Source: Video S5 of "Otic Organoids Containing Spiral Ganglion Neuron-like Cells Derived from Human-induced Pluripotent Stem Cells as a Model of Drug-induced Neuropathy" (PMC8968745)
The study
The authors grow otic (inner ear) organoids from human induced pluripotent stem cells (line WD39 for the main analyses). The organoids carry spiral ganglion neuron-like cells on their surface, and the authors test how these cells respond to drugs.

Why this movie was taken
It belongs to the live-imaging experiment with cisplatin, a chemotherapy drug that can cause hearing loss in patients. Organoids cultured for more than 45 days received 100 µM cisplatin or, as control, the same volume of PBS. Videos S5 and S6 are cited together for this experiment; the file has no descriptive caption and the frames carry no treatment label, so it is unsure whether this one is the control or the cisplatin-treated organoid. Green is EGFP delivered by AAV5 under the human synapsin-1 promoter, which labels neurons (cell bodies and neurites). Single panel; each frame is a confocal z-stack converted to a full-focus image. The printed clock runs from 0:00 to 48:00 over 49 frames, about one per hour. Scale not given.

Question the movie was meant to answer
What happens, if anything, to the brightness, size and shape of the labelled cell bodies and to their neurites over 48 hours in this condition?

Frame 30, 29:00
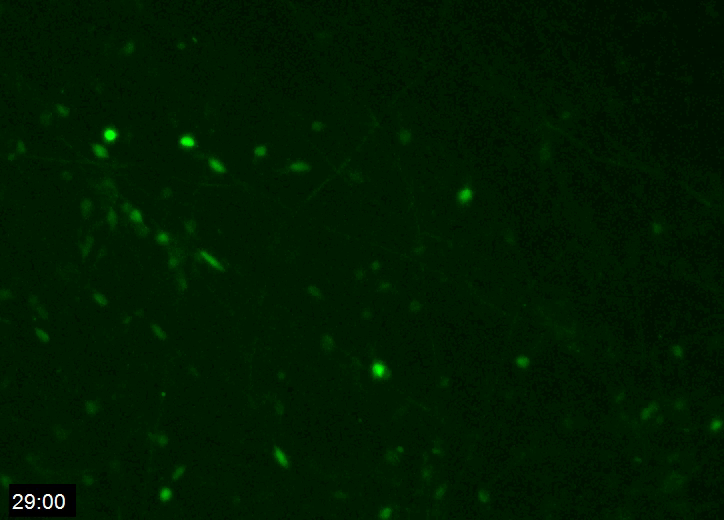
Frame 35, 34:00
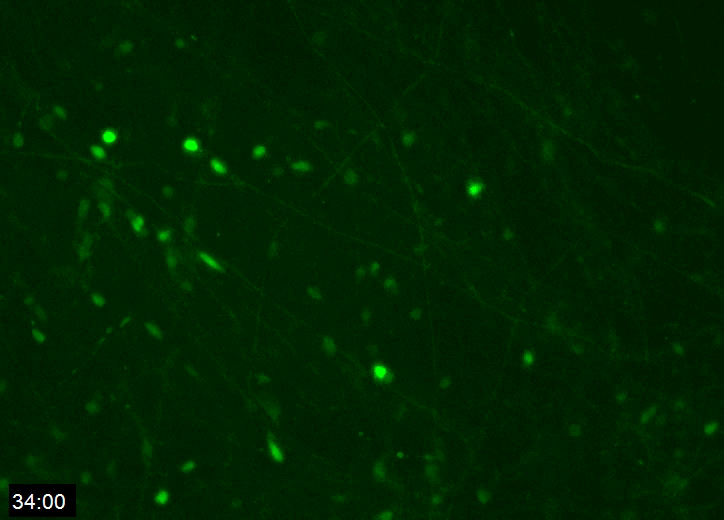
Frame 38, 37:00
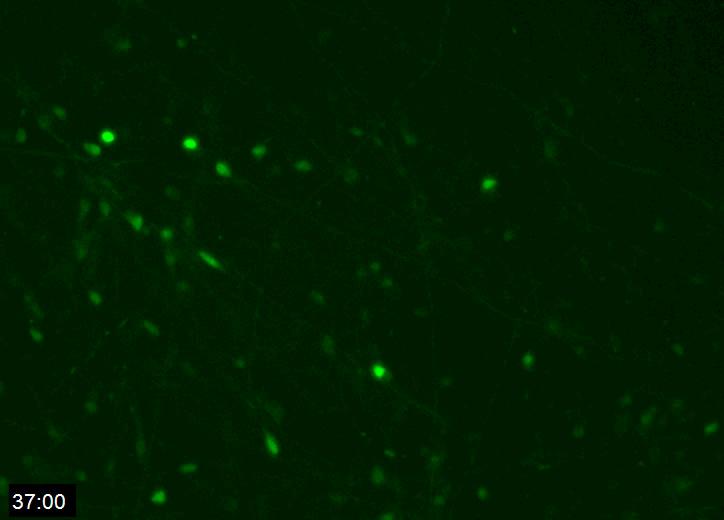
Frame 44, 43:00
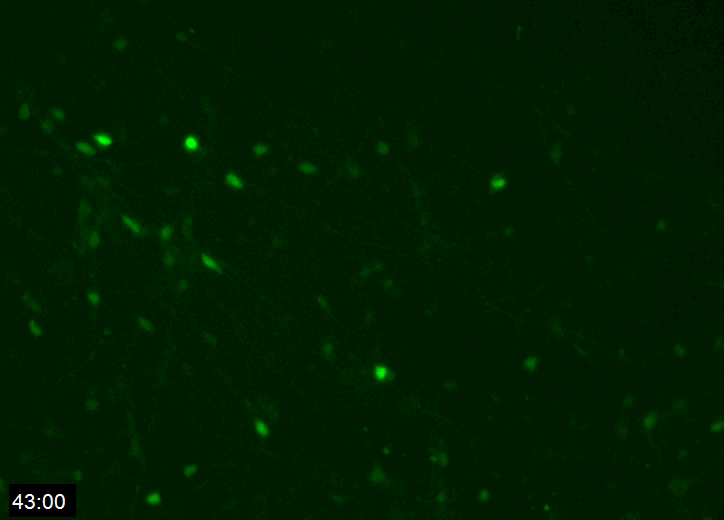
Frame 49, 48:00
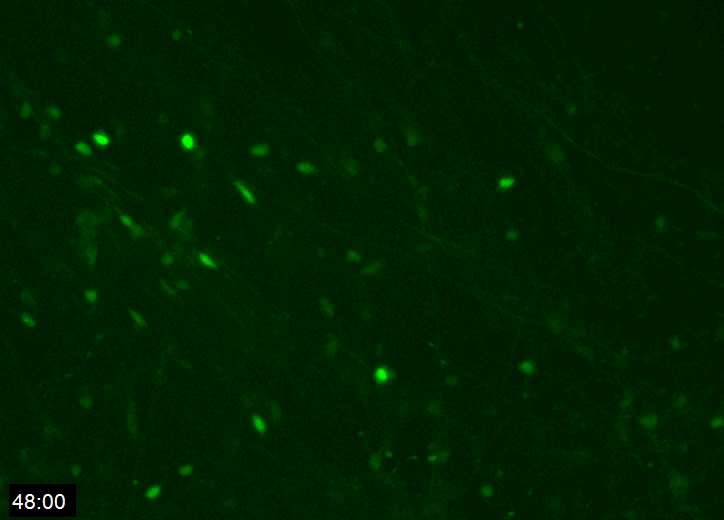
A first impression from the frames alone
Several separate neurons start moving their cell bodies within about the same few hours (about 32:00 to 36:00). Seen: for most of the first 32 h these somata stay nearly in place apart from the shared drift. Between about 32:00 and 36:00 at least five of them start to shift relative to their neighbours, in different directions, and several keep moving to 48:00. The bright soma right of centre pauses and then moves further late. Different directions argue against one local tissue flow or a stage shift. Inference: a shared trigger such as a medium, temperature or secreted-factor change, a network activity state, or a delayed response to the treatment may switch on movement. Neither the notes nor the background explains a common onset. Global brightening near 34:00 makes dim cells easier to track, so part of the apparent synchrony could be detection.

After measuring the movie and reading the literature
Three bright neurons crawl late in control organoid
In one untreated inner-ear organoid, 3 of the 24 brightest tracked nerve cells, which had shifted little over the preceding eight hours, began gliding in different directions within a few hours of each other on the second day; other cells moved at other times, so a shared trigger is not shown.

A shared switch is not shown. Of the five somata named, three fit and two do not: the dim low-left soma was drifting from about 23-26 h, and the small upper-central one migrated at 10-22 h, rested, and moved again at 33-38 h. Across all detections, fast directed movers are no commoner at 32-36 h than before. The field is the PBS control in Fig. S9A, so cisplatin is not the cause.

What is real is late travel by three bright somata, among 24 tracked. The right-of-centre, spindle and tapered somata shift little between 24 and 32 h, then move 32-45 px by 48 h in different directions. Raw distances, free of registration, agree: the spindle is 34-38 px from its round neighbour until 36 h and 80 px at 48 h. Neighbours stay put and no stage step occurs then. By eye they start at 32-35 h, but hinge fits span about 28-37 h, with one range reaching 23.5 h. They were not perfectly still before: the tapered cell shifted at 12-18 h and the right cell crept slowly.

Does this cluster exceed chance? Among bright cells, three to four moving together gives p = 0.012-0.030 if the time was fixed in advance and 0.06-0.13 if any time could have been picked. The all-track test was too weak to decide. Other bright somata began at other times, including about 26-28 and 41 h.

The other control, S3 (Fig. S8A), was tracked the same way: 0 of 24 somata moved more than 25 px at 32-48 h, against 5 of 24 here, and none started as a group. S6 has movers throughout, but its cells fade and few tracks are complete. S4 was only inspected.

The likeliest account is separate, stop-and-go soma translocation by individual neurons, a known behaviour; mouse spiral ganglion neurons also migrate. Active crawling versus pulling by neurites is untested, because full-focus images discard depth. So is any role for handling around the 23-24 h field jump: no log exists, and the protocol changes medium only at 48 h.

The paper never mentions motility, but Fig. S9A shows the spindle, its Cell 1, leaving its neighbour between 36 and 48 h. A fixed measuring window would lose that cell. 3D tracking of raw stacks and replicate controls would settle the trigger question.

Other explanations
1. A shared switch (handling near the 23-24 h field jump, temperature, secreted factor, network activity): about 12%. For: local p 0.012-0.030; jump precedes the bright onsets by about 8-12 h. Against: no population rise, other movers start at 13-28 h and 41 h, corrected p not below 0.05, none in S3. The logs, activity recording and replicate PBS organoids it needs are unavailable.
2. Passive movement by tissue tension, neurite pulling or sliding on a curved surface: about 15%. For: strong early deformation and the right soma's slow earlier creep. Against: close neighbours stay put and directions differ. Needs 3D stacks; not testable here.
3. Detection artefact of the 33-34 h brightening (mean 26.7 to 35.6): about 5% for the bright three, whose raw distances change steadily for hours afterwards; plausible for dim cells.
4. Delayed cisplatin response: about 3%; the field is labelled Control in Fig. S9A.

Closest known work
Nearest opened: PMC11790904 (passages read): neurons migrate in a saltatory way, leading-process extension then somal translocation; same stop-and-go kind, but olfactory interneurons over minutes. PMC3981815 (opening passages read): mouse spiral ganglion neurons migrate and Schwann cells give a stop signal; same lineage in vivo, but a knockout, no human cells, no timing. PMC13368796 (passages read): iPSC forebrain assembloids, drift-corrected migration; other neurons, faster (0.068 um/min fit for SOX10 cells). PMC8968745 (passages read, source): same cells, movement visible in Fig. S9A but undescribed. Left as new: only that 3 SGN-like somata in one control organoid aged over 45 days moved 25-30 um late in the recording. Five searches showed no title or opening on synchronous onset in such neurons.

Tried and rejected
Stage or focus step at 33-34 h: no registration jump. Population-wide onset: no rise in all detections; all-track shuffle underpowered, so not used as evidence of absence. Tracker lost the upper-central soma; reassessed by eye. Uniform-onset Monte Carlo: 0.015 for three chosen cells over 40 h but 0.69 if eight movers are eligible, so selection decides it. S3 run with an 18 px threshold at a larger filter scale found only 2 of 24 movers, none late. Cisplatin as cause: rejected by Fig. S9A.

